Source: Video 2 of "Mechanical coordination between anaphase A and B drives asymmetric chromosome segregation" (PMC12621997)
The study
The authors film live C. elegans embryos, track chromosomes and spindle poles in anaphase, and ask how much chromosomes move relative to their own pole, apart from the poles moving apart, and what regulates this.

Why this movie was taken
It compares one-cell embryos with an intact or disrupted central spindle (midzone). Top left, control; top right, spd-1(RNAi), depleting SPD-1 (PRC1), a microtubule crosslinker of the central spindle; bottom, midzone cut by UV laser about 20 s after anaphase onset, near the posterior (left panel) or anterior (right panel) chromosome set. The cut was placed near one set to avoid photobleaching both. Magenta: mCherry-HIS-58 (histone H2B, chromosomes). Green: GFP::TBG-1 (γ-tubulin, spindle poles) and GFP::AIR-2 (Aurora B, marker of anaphase onset and the central spindle). Overlap looks white. Maximum projections of 4 planes 2 µm apart, every 10 s, from -10 to 150 s relative to anaphase onset. Scale bar 10 µm.

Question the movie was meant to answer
Does disrupting the central spindle change how the spindle poles and chromosomes move, including relative to each other, during anaphase?

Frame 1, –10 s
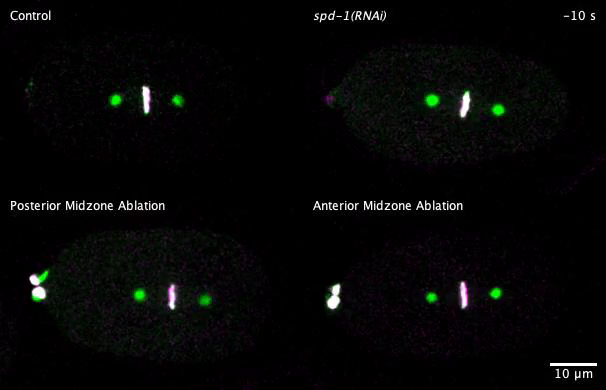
Each panel shows a one-cell *C. elegans* embryo whose mitotic spindle is about to pull sister chromatids apart. GFP::TBG-1 marks the centrosomes, which organise the poles. Between them the histone-labelled holocentric chromosomes form a single tight plate, and GFP::AIR-2 overlaps them there, as expected for Aurora B holding its pre-anaphase position on chromosomes, before it transfers to the central spindle. All four embryos are therefore in metaphase, with sisters still joined: each plate sits about midway between poles 13–14 µm apart. Bright polar bodies at one end of both ablation embryos mark the anterior.

From other work, cortical dynein pulls on astral microtubules to separate the poles, more strongly at the posterior, while the central spindle, bundled by SPD-1, resists that pull and links the separating chromosome sets. It may also push them outward. Chromosomes can thus travel with their poles or move relative to them, and the pole-to-chromosome distance distinguishes the two.

The experiment weakens the midzone by SPD-1 depletion or cuts it by laser. No cut has been made yet, and the spd-1(RNAi) spindle has about the same length and alignment as the others, so SPD-1 loss has not visibly disturbed metaphase. This matched start makes later differences attributable to anaphase.

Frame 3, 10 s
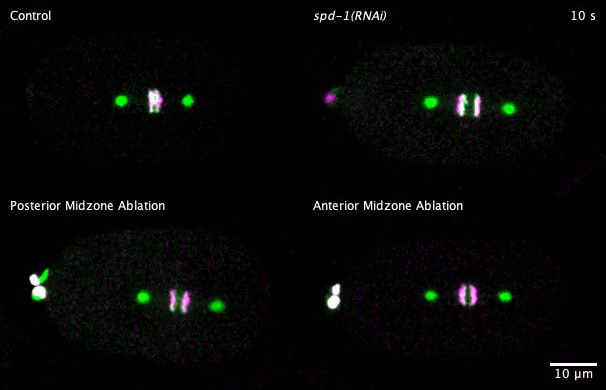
All four embryos have entered anaphase: separase has presumably cleaved cohesin, and the single plate has become two parallel sister sets. The sets have separated by about 1.4 µm in control, 2.4 µm and 2.7 µm in the anterior and posterior ablation embryos, and 3.5 µm in *spd-1(RNAi)*. AIR-2 now lies toward the facing inner edges of the sets, consistent with the start of its transfer to the central spindle.

The spindles lengthen too, to about 14 µm in control, 16 µm in both ablation embryos and 17 µm in *spd-1(RNAi)*, mostly because the posterior pole advances posteriorly. This fits the stronger posterior cortical pull. Most of the separation in *spd-1(RNAi)* is shared with the poles. However, the sets now lie about 6.3–6.7 µm from their poles in all four embryos, against 6.7–7.3 µm from plate centre to pole at onset. A small movement toward the poles may therefore have begun, although part of this difference is simply that sisters start on opposite faces of the plate.

The *spd-1(RNAi)* lead may reflect a weakened brake. However, the ablation embryos, not due to be cut until about 20 s, also lead the control, so differences in onset timing within a 10 s interval could contribute.

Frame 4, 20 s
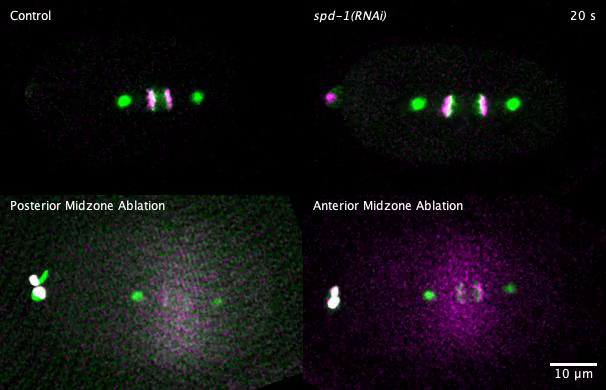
The *spd-1(RNAi)* spindle is now elongating more than twice as fast as control, as expected if cortical pulling meets a weaker midzone brake. Its poles gain about 3.5 µm, reaching 20 µm, against 1.5 µm in control, which reaches about 15.5 µm. Its sister sets separate from 3.5 to about 7.5 µm, so most of that movement is carried by the poles; the anterior pole moves most, whereas in control the posterior pole does. Control sets reach about 3.6 µm apart, where *spd-1(RNAi)* was 10 s earlier, so an onset offset is still possible.

Chromosomes also move toward their poles. In control the sets gain about 2.2 µm, more than the poles do, and now lie about 6 µm from them; in *spd-1(RNAi)* the distance shortens by a similar few tenths of a micrometre, to 6.2–6.3 µm.

Control AIR-2 lies between the sets as well as on them, and more strongly than in *spd-1(RNAi)* when its sets were equally far apart, consistent with transfer to the midzone. In *spd-1(RNAi)* it remains mainly on their inner edges.

The haze in both ablation embryos probably marks the laser cut. It obscures the posterior-ablation chromosomes, but both anterior-ablation sets remain detectable, about 4 µm apart. Pole dimming is unreliable here. Both spindles are about 17 µm long, too early to show a response.

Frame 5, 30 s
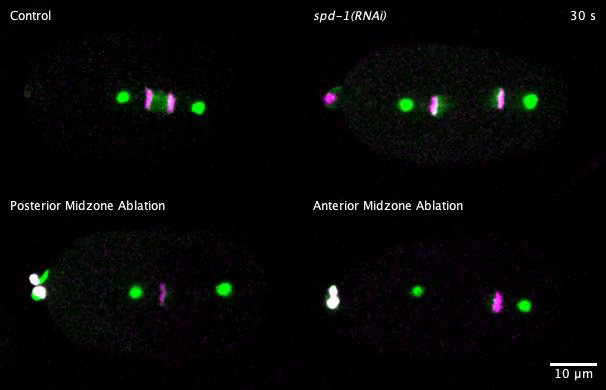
The *spd-1(RNAi)* spindle is now being pulled apart almost unopposed: its poles gain about 6 µm, reaching 26 µm, and its sister sets separate from 7.5 to 14 µm while staying roughly 6 µm from their poles. Control poles gain only about 0.5 µm. Starting from the same 3.5 µm set separation, *spd-1(RNAi)* elongated far more in 10 s, which weakens the onset-offset explanation.

Control sets separate by about 1.2 µm, more than twice as much as their poles, and now lie 5.5–5.9 µm from them. Movement toward the poles therefore supplies most of their separation in this interval. The control posterior pole also swings sideways by about 2 µm. AIR-2 now fills the space between the sets, marking an assembling central spindle; in *spd-1(RNAi)* it stays mainly on the sets' inner edges.

After cutting, the poles separate by about 6 µm in the anterior-ablation embryo but 2 µm in the posterior one, still over three times the control gain. The difference perhaps reflects cut completeness or timing. The set nearest each cut is almost undetectable, probably photobleached. The surviving sets lie just under 6 µm from their poles, closer than before the cut, so they remain attached and move with them.

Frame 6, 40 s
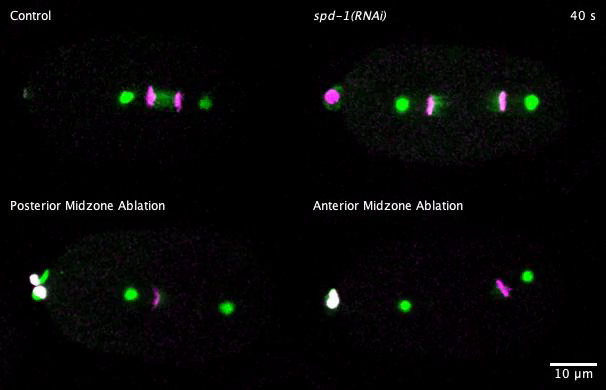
In *spd-1(RNAi)*, rapid elongation has nearly stopped: the poles gain only about 1 µm, reaching 27–28 µm. Its sets stay about 6 µm from their poles, so in this interval they move as passengers. The slowdown probably means the poles are nearing a cortical force balance. AIR-2 trails inward from each set but leaves the middle empty, consistent with an unbridged midzone.

Control spindles keep elongating slowly, by about 0.7 µm to 17 µm, while the sets separate by about 1 µm, to just under 6 µm. The anterior set is now only about 5.2 µm from its pole. This adds to the poleward movement of the previous 20 s. AIR-2 still spans the gap, marking a continuous central spindle.

The anterior-ablation poles gain about 4 µm and swing sideways in opposite directions, suggesting unbalanced cortical pulls. The visible posterior set tilts to keep facing its pole, still about 6 µm away, so its attachments hold. The posterior-ablation poles again separate more slowly, by just under 2 µm, but the posterior pole swings sideways by about 4 µm. The surviving set bends, perhaps from uneven pulling along its length. AIR-2 trails from the inner face of each surviving set and does not bridge the cut spindle, resembling *spd-1(RNAi)*.

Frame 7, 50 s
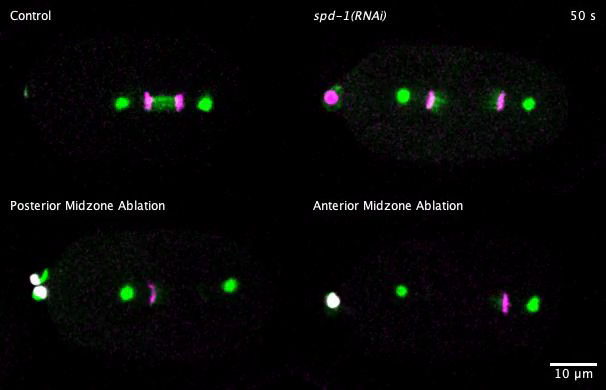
Elongation has now reached its limit in *spd-1(RNAi)*: the poles stop separating at about 27 µm, and the sets stay about 6 µm from them. This supports the proposed force balance. Its anterior pole swings sideways by about 2 µm, so this spindle rocks too, though less than the cut ones. AIR-2 remains in two separate zones beside the sets, so no bridging midzone has formed.

In the ablated embryos cortical pulling probably now acts largely sideways. The anterior-ablation poles gain only about 1.5 µm, to about 28 µm, while both reverse their earlier swing, the posterior one by about 6 µm. This suggests the transverse rocking known from normal one-cell anaphase. The posterior set turns with its pole and stays about 6 µm away, so its attachments transmit the movement. The posterior-ablation poles also gain about 1.5 µm; the posterior pole reverses by about 5 µm while the anterior barely moves, consistent with stronger posterior pulling.

In control, poles and sets each separate by about 0.8 µm, so this interval adds no further poleward movement. AIR-2 still spans the midzone.

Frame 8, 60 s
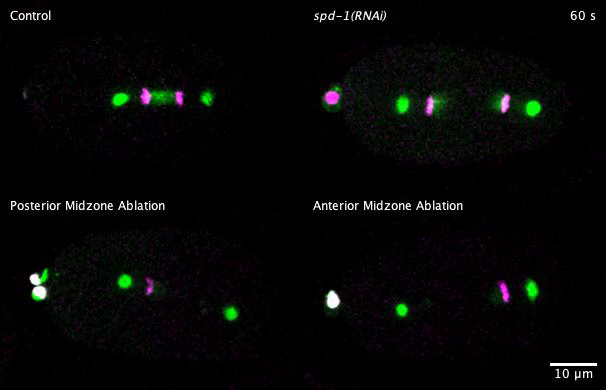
Cortical pulling probably now rocks the cut spindles more than it lengthens them. In the anterior-ablation embryo both poles reverse again, by about 4 µm anteriorly and 3 µm posteriorly, while staying about 28 µm apart. A second reversal in 20 s supports an oscillation, as known for normal one-cell anaphase, with opposing cortical pullers probably winning alternately. The surviving set tilts and follows its pole, still about 6 µm away. In the posterior-ablation embryo the posterior pole swings about 6 µm and the anterior one 2–3 µm the opposite way; this spindle still gains about 1.5 µm, reaching 23–24 µm, so it has not reached its limit.

*spd-1(RNAi)* remains near its plateau, at 27–28 µm, with AIR-2 still in two separate zones.

Control poles gain about 0.7 µm and its sets about 0.5 µm, so no further poleward movement is seen. The whole control spindle shifts sideways by about 1 µm together, consistent with its AIR-2-marked midzone coupling both halves.

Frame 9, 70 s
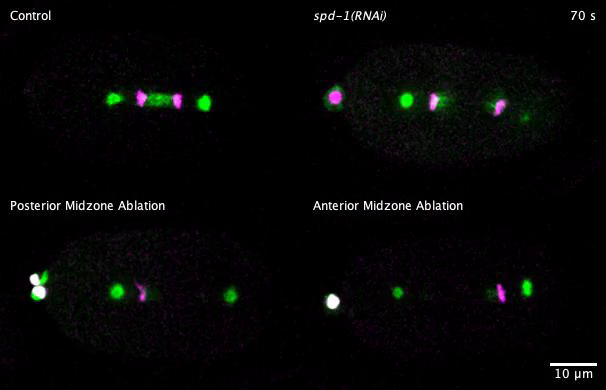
Transverse rocking now brings the cut spindles back toward the embryo's long axis. In the posterior-ablation embryo the posterior pole swings about 4 µm and the anterior one about 2 µm, in opposite directions. Elongation slows to about 0.6 µm, reaching 24–25 µm, so this spindle too may be nearing its limit. In the anterior-ablation embryo the anterior pole swings back nearly 4 µm while the posterior one barely moves sideways, and length holds near 28 µm. The surviving sets stay 5–6 µm from their poles.

In *spd-1(RNAi)* the posterior pole's TBG-1 signal suddenly almost disappears and the neighbouring set tilts toward it. The pole has probably rocked partly out of the imaged planes; abrupt centrosome disassembly is less likely. The apparent 2 µm shortening of both pole and set separation may therefore be partly projection, not true collapse.

Control poles and sets each separate by about 0.6 µm as the whole spindle shifts anteriorly by nearly 1 µm. AIR-2 still bridges the sets, supporting mechanical coupling of the two halves.

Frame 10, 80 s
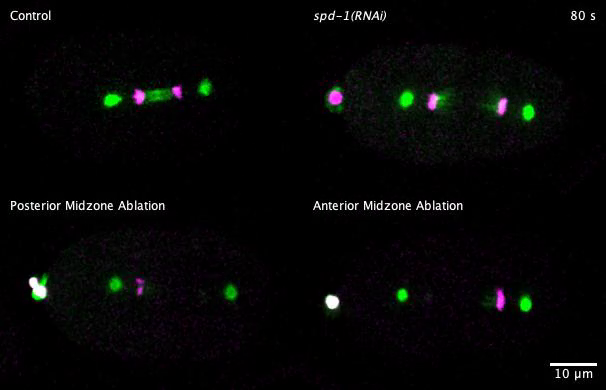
Cortical pulling now rocks the control spindle more strongly than before: its posterior pole swings sideways by about 3 µm while the anterior pole barely moves, consistent with stronger posterior pulling. The posterior set follows by about 2 µm and the AIR-2-marked midzone tilts with it, staying nearly straight. The two halves therefore turn much like a single rod, unlike the widely separated halves of the cut spindles. Control poles gain about 0.7 µm and the sets about 0.5 µm, so no further poleward movement is seen.

In *spd-1(RNAi)* the posterior pole's TBG-1 signal returns at full strength within 10 s, supporting a brief exit from the imaged planes rather than disassembly. With both poles bright again, they are about 26 µm apart, 1.5 µm closer than at 60 s, so this spindle may be starting to shorten. The AIR-2 zones remain unbridged.

The anterior-ablation posterior pole swings over 3 µm, its set following about 5.5 µm away; length falls by about 1 µm, perhaps as pulling relaxes. The posterior-ablation spindle holds near 24–25 µm. Its surviving set now looks pinched into two lobes that still touch, probably because its bent middle lies partly out of focus.

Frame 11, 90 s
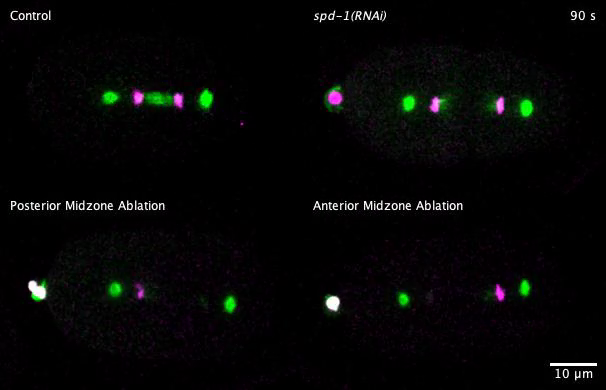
The overstretched *spd-1(RNAi)* spindle now seems to be relaxing: its poles come about 1 µm closer, to 25 µm, and its sets by the same amount. Both poles stay bright, so loss of focus explains this less easily than at 70 s. This continues the shortening of the previous interval and suggests a slow recoil, perhaps as cortical pulling wanes.

Cortical forces still rock the cut spindles. The posterior pole swings about 3 µm in both, while length holds near 26 µm (anterior ablation) and 24–25 µm (posterior ablation). The visible sets remain 5–5.5 µm from their poles, slightly closer than just after the cut. The two lobes in the posterior-ablation embryo now look nearly continuous, favouring a focus effect over a split.

The control posterior pole swings back by over 2 µm, with its set and AIR-2-marked midzone following, so the spindle realigns as a unit. Its poles and sets each gain about 0.5 µm, again without further poleward movement.

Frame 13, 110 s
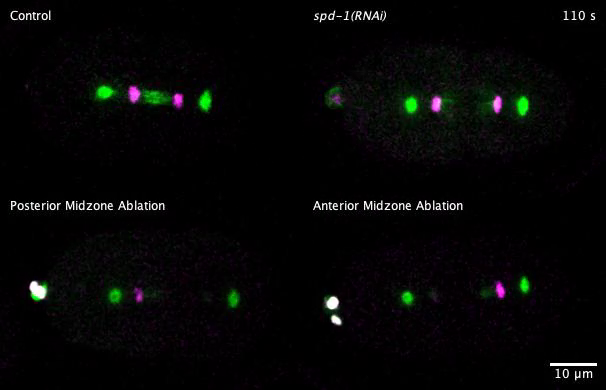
The cut spindles now rock less, probably because cortical pulling weakens. In the anterior-ablation embryo the poles still swing in opposite directions and return within about 20 s, but by 2–3 µm, against up to 6 µm around 50–60 s. That spindle shortens slightly, to 25 µm, while the posterior-ablation one holds near 25 µm. A very faint spot 5–6 µm inside the pole nearer each cut is probably the bleached chromosome set. If so, those sets also stayed attached and were carried with their poles.

The *spd-1(RNAi)* poles approach steadily, from 25 to just under 24 µm, and the sets from 14 to 13 µm. This continued decline supports relaxation as cortical pulling wanes, though waning force is inferred. Its AIR-2 zones remain unbridged, yet the cell outline now dips on both sides midway between the sets, probably as the cleavage furrow begins. A furrow without a continuous midzone is compatible with other work, in which *spd-1* depletion leaves cytokinesis mostly complete (PMC10634869).

The control spindle instead keeps lengthening: its poles gain about 1 µm, to 21.4 µm, and its sets 0.8 µm, to about 9.4 µm. AIR-2 still spans the midzone, which tilts with the spindle. Its anterior set drifts slightly away from its pole, to about 6.2 µm, so poleward movement is not continuing there.

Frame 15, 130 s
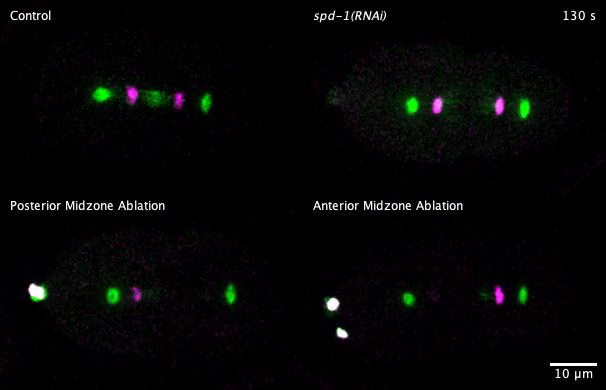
The *spd-1(RNAi)* spindle seems to have stopped relaxing: its poles hold near 24 µm and its sets near 13 µm. The remaining pulling and resisting forces have therefore probably come back into balance. The dip in its cell outline persists between the two AIR-2 zones, which still lack a bridge.

In the anterior-ablation embryo, the posterior pole and its set swing back about 2 µm to the long axis within 10 s and then stay there. The anterior pole moves only about 1 µm, and the spindle shortens to just over 24 µm. This supports fading cortical pulling. The posterior-ablation posterior pole still rocks by 1–2 µm, with length unchanged near 25 µm. The visible sets remain about 5 µm from their poles.

Control keeps elongating without relaxing, its poles gaining about 0.7 µm to 22 µm and its sets about 0.6 µm to 10 µm, again without poleward movement. Its AIR-2 signal is about a quarter dimmer than at 110 s, perhaps partly from bleaching, and gathers into a zone about 3 µm long at the midzone centre. Posterior centrosomes are flattened across the spindle axis, as known from microtubule pulling on the pericentriolar material (PMC13643532); the control anterior centrosome is instead drawn out along the axis.

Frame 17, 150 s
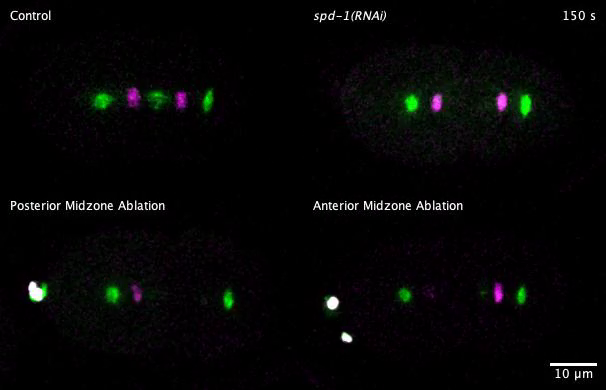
The system has settled into a late-anaphase balance. The disrupted spindles no longer relax: the *spd-1(RNAi)*, anterior- and posterior-ablation poles are all 24–25 µm apart. Rocking is down to about 1 µm, consistent with weak remaining cortical pulling.

Control elongation has also slowed, to about 0.3 µm in 20 s, leaving its poles between 22 and 23 µm apart and its sets just over 10 µm apart. Both halves realign with the long axis together, still joined by AIR-2, which forms a compact zone about 3 µm long, probably as the midzone compacts before cytokinesis. A furrow cannot be made out in control, but the dip between the *spd-1(RNAi)* halves, probably its furrow, remains.

Control therefore approaches the disrupted length slowly, supporting the midzone as a brake on elongation speed. Chromosome position relative to the poles also differs. *spd-1(RNAi)* sets now lie 5–5.3 µm from their poles, against 6.4–6.7 µm at 10 s, and the surviving sets after ablation lie about 5 µm away. Control sets approached to about 5.5 µm on average by 40 s, but the anterior one then receded to about 6.6 µm while the posterior stayed near 5.7 µm. Disrupted spindles thus kept closing this distance when control did not.

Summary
Cortical pulling probably separates the poles, chromosomes travel mostly with their poles once the midzone is disrupted, and the central spindle restrains pole separation. At –10 s all four embryos had a tight metaphase plate between poles 13–14.5 µm apart; sister sets were separate by 10 s. In control, AIR-2 marked a continuous central spindle from about 30 s. The poles separated steadily from about 16 µm (30 s) to 22–23 µm (150 s), and both halves tilted together. In *spd-1(RNAi)*, AIR-2 stayed in two unbridged zones. The poles reached about 26 µm by 30 s and 27–28 µm by 40–60 s, then relaxed to about 24 µm; a probable furrow appeared from about 100–110 s despite the broken midzone. After anterior ablation the poles reached 28 µm by 50 s, then fell to 24–25 µm; after posterior ablation they rose more slowly to 25 µm and stayed there. The cut spindles rocked by up to 6 µm around 50–60 s, against 2–3 µm in control and about 2 µm in *spd-1(RNAi)*, and rocking faded by 150 s, probably as cortical pulling waned.

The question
Partly. Pole movement is answered clearly for these embryos: disruption makes poles and chromosomes separate faster and farther (30 and 60 s), by two independent methods. Chromosome movement relative to the poles changes less but is present in all. From 10 to 40 s control sets moved about 0.9 µm closer to their poles (6.4 to 5.5 µm on average), at least as much as *spd-1(RNAi)* sets (6.6 to 6.0 µm), so this early movement needs no disruption and does not require SPD-1. Afterwards disrupted sets kept closing, from 5.7–6 µm to about 5–5.3 µm at 150 s, whereas the control average rose to about 6.2 µm. An intact midzone may therefore limit late poleward movement. One embryo per condition, bleached sets and projected distances leave this unproven.

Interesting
1. In control, the anterior pole–chromosome distance fell to 5.2–5.5 µm at 30–60 s, then grew to about 6.6 µm by 150 s, while the posterior one stayed at 5.6–5.9 µm. A second control embryo, in the study's Video 1, shows the same anterior fall and regrowth (roughly 6 to 7 µm). The anterior half-spindle may yield differently to tension. Confidence is moderate for the pattern, low for the cause, because the centrosomes deform, the anterior one lengthening along the axis. Test with 3D tracking in many embryos, and with depletion of GPR-1/2 to reduce cortical pulling.

2. In *spd-1(RNAi)*, AIR-2 lingered on the inner edges of the sets (30 s), trailed from them (40–90 s) and remained on them at 150 s, when little was left on control sets. It also trailed from the surviving sets after ablation. SPD-1 may help AIR-2 leave chromosomes, or AIR-2 may simply lack a bridged midzone to bind. Confidence is moderate for the pattern, low for the cause. Test by quantifying AIR-2 alongside labelled tubulin.

3. The disrupted spindles converged on 24–25 µm, with or without overshoot. Cell geometry or the cortical force balance may set this length. Confidence is moderate for the convergence, low for the cause. Test in embryos of altered size or with reduced cortical force.

